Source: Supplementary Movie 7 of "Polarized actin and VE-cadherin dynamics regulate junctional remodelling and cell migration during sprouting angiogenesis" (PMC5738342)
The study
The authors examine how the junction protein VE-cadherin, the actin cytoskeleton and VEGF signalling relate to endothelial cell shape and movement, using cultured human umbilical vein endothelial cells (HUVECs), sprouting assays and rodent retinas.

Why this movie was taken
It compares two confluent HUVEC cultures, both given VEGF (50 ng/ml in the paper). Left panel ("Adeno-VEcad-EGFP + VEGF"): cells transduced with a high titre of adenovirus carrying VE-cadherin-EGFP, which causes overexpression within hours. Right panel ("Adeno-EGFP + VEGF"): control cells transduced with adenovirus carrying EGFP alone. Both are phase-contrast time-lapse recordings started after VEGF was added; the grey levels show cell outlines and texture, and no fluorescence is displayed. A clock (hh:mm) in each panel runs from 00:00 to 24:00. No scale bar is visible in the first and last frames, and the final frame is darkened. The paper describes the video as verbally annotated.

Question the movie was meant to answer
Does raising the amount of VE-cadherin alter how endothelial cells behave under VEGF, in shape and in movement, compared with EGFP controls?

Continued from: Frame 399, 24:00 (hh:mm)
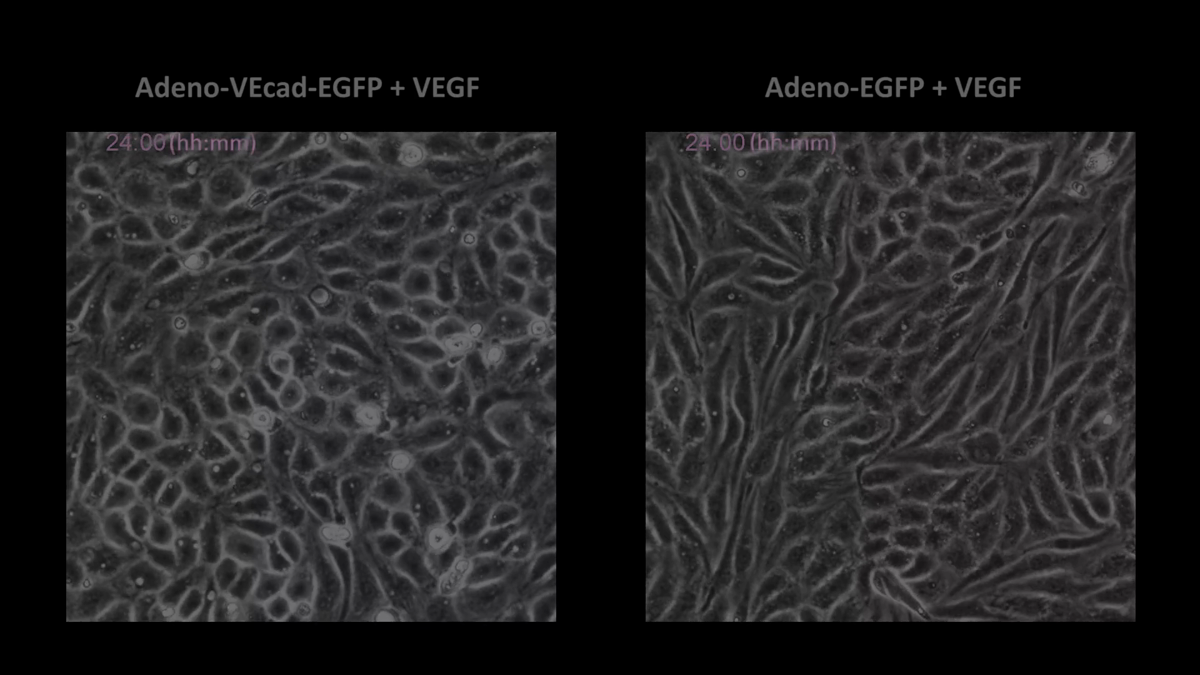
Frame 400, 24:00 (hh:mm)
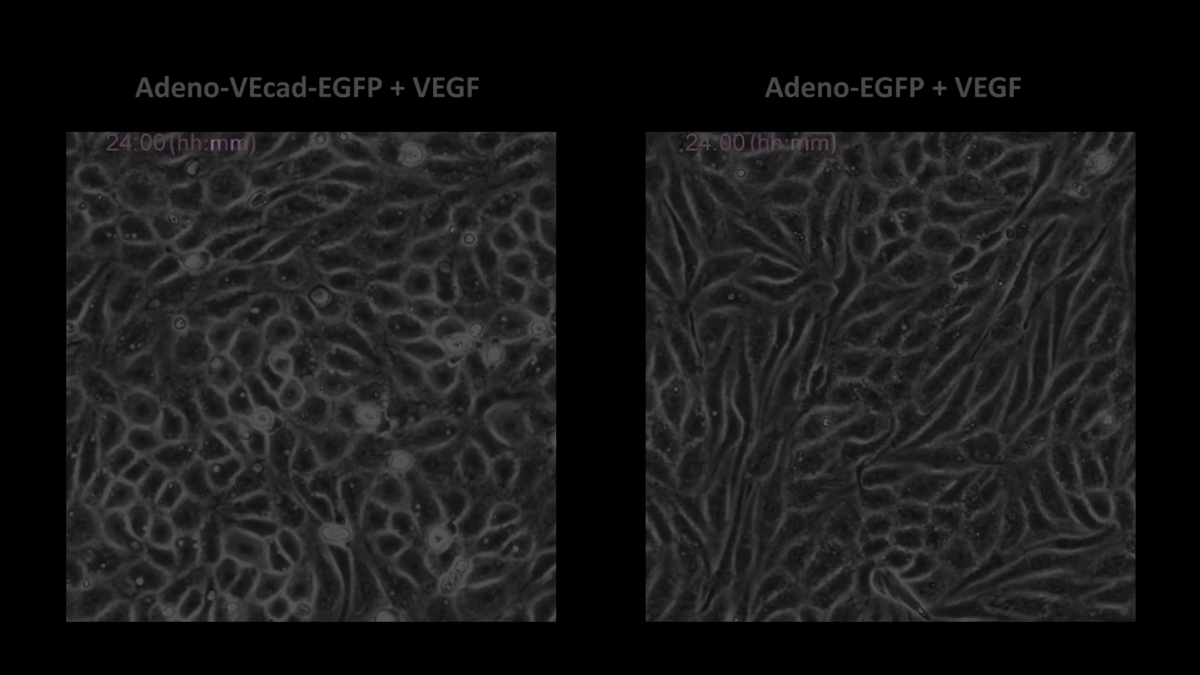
Neither endothelial sheet changed: the clock still reads 24:00, and the VE-cadherin polygons, the rounded cells among them and the control streams keep identical outlines and neighbours. The movie is only fading out further, so the weaker halos carry no information about cell height, adhesion or survival.

Because no biological time passed, this stillness cannot be counted as stable packing, and the two-lobed body at the head of the lower fan remains unidentified. The conclusion from the preceding 24 hours stands: under VEGF, excess VE-cadherin went with compact cells that mostly kept their neighbours, while EGFP controls elongated and realigned, probably because their junctions remodel more readily.

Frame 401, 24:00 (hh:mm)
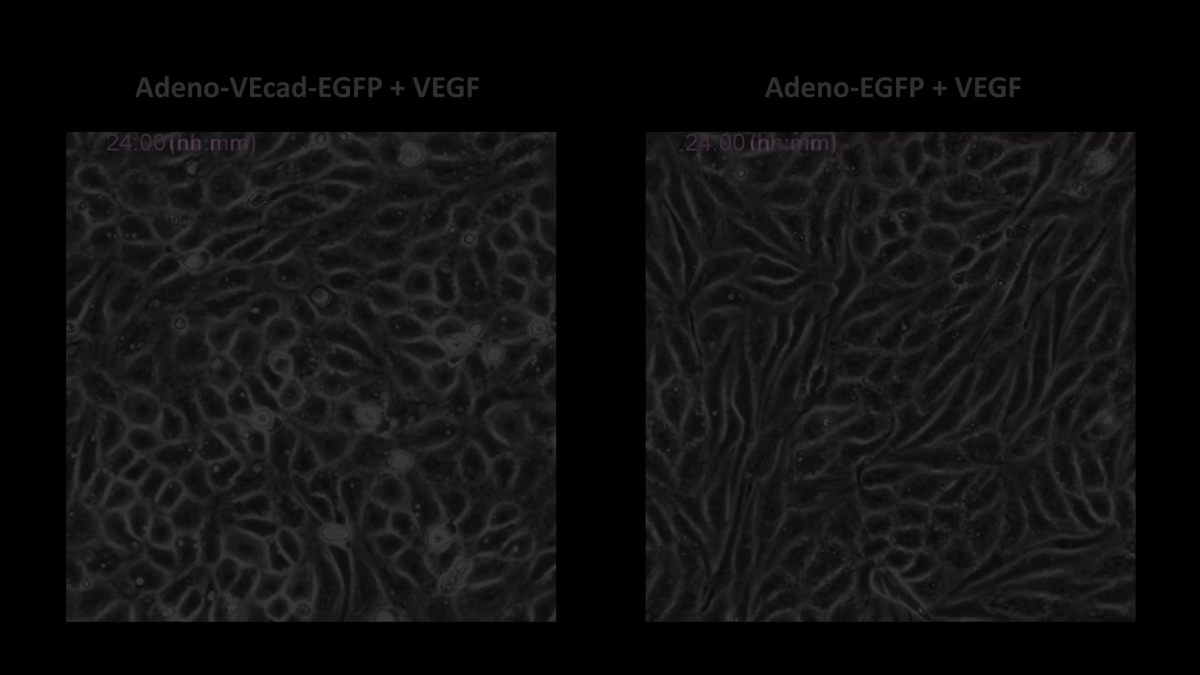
Neither endothelial sheet changed: the clock is still at 24:00, and the VE-cadherin polygons, the rounded cells among them and the control streams keep the same outlines and neighbours. The movie has only faded further, so the fainter halos say nothing about cell height, adhesion or survival.

With no biological time elapsed, the held image adds nothing about junction stability, and the two-lobed body at the head of the lower fan still cannot be identified as blebbing, dividing or floating. The answer continues to rest on the 24 hours of recording: under VEGF, cells with excess VE-cadherin mostly stayed compact beside the same neighbours, while EGFP controls elongated and realigned, probably through more readily remodelled junctions, with starting packing and viral stress not excluded.

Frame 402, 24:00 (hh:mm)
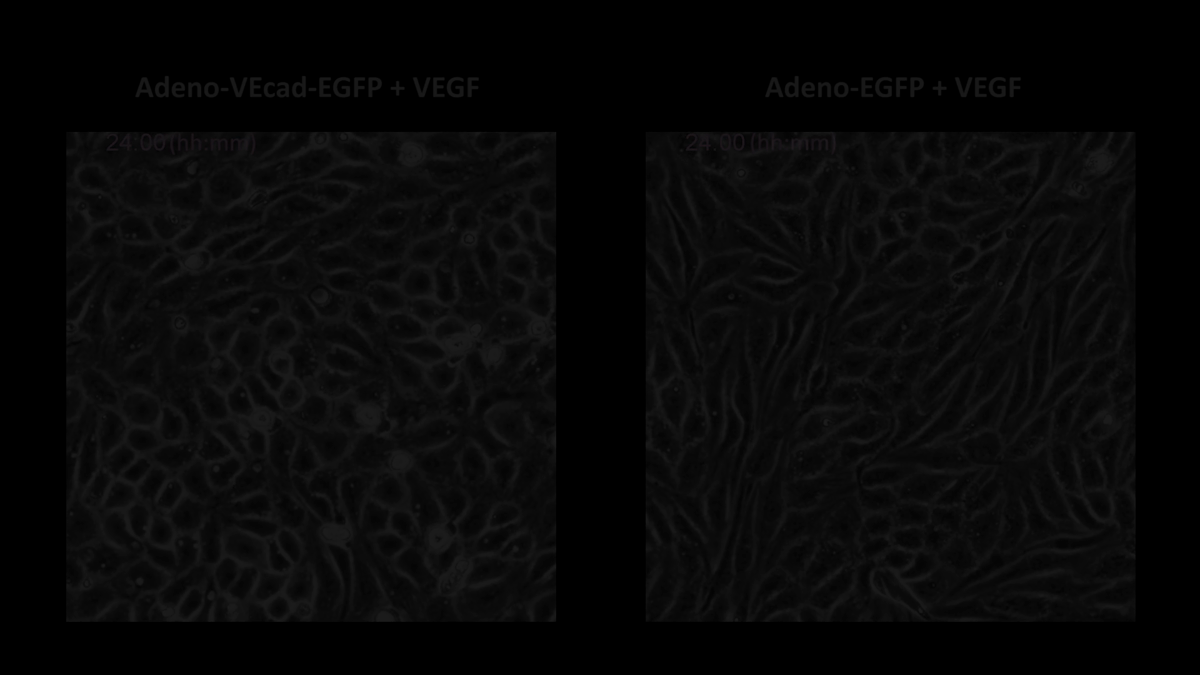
Neither endothelial sheet changed: the clock is still at 24:00, and the VE-cadherin polygons, the rounded cells among them and the control streams keep the same outlines and neighbours. The fade-out is now nearly complete, so the lost contrast says nothing about cell height, adhesion or survival, and the two-lobed body at the head of the lower fan stays unidentified.

The movie's answer therefore rests on the recorded day. Under VEGF, cells with excess VE-cadherin still moved, rounded up and resealed gaps, but mostly stayed compact beside the same neighbours, while EGFP controls elongated and realigned into streams. Excess VE-cadherin probably stabilises junctions and so restrains elongation and neighbour exchange. Junction turnover was not imaged, and starting packing and viral stress remain possible contributors.

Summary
In an endothelial sheet, VE-cadherin holds neighbouring cells together and couples their junctions to actin. From other work, VEGF loosens these junctions and drives protrusion, so cells can elongate and slide past each other without breaking the layer. Both sheets started confluent and similar in shape, cells being about 1.5 times longer than wide (00:00).

The EGFP controls realigned collectively: slender cells bundled and dispersed (03:00–07:30), fans and streams spread (09:50), and a long oblique stream formed (19:40). They moved most in the first 12 hours and slowed as alignment built up, finishing largely as spindles with polygonal pockets.

The VE-cadherin cells still moved, at about half the control rate for 12 hours. Their alignment rose slightly to 09:50 and then fell back, and most of the sheet stayed polygonal to 24:00, though some upper and lower-fan cells remained elongated. One granular central cell retracted and respread twice in place (03:20–07:00 and 11:30–13:00). Rounded cells accumulated after 12:10. In other work, high junctional VE-cadherin blocks the actin-driven lamellipodia that renew contacts (PMC7815704). That probably explains the restraint, but neither junction turnover nor actin was imaged.

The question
Yes, in these fields, for both shape and movement. Shape: the sheets start alike and diverge from about 09:50; by 24:00 controls are clearly more elongated and aligned, while VE-cadherin cells are slightly rounder than at the start. Movement: control cells shifted about 2 to 2.8 times as far until 12:10 and about 1.3 to 1.8 times as far later, and slip between points about a cell apart was larger too. The movement difference is present within the first 01:40, before shapes diverge. Excess VE-cadherin restrains motion without abolishing it. In the study's companion recording of HUVECs given VEGF or PBS, VEGF cells became strongly aligned and PBS cells much less so, yet PBS cells moved about four-fifths as fast. So VEGF probably drives much of the alignment seen here, while excess VE-cadherin may restrain basal movement as well as the VEGF response. Density, viral stress and one field per condition still limit the causal claim. The dimmed 24:00 frames add nothing.

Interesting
Rounded, bright cells accumulate in the VE-cadherin sheet: about two at 12:00, seven at 14:00 and ten or so from 18:00, against none or one in the controls. This could mean overload toxicity, extrusion or arrested rounding. I am confident of the increase, not of its cause, since some cells flattened again and one bright pair came from two neighbours that rounded separately. Caspase and mitotic markers, with virus-dose matching and a non-adhesive VE-cadherin mutant, would separate these.

Control cells converge on points, clearly at upper left by 19:40. These may be tension foci, or defects where differently aligned domains meet. The pattern is clear; its mechanical meaning is a guess. Traction microscopy, orientation maps and laser cutting of junctions would test it.

A compact cluster near the top of the controls resists elongation all day and is still polygonal at 24:00. Local crowding, or cells with more VE-cadherin or less VEGFR2, could explain it. I am confident that it persists and unsure why. Staining for both proteins after tracking, and seeding at different densities, would help.

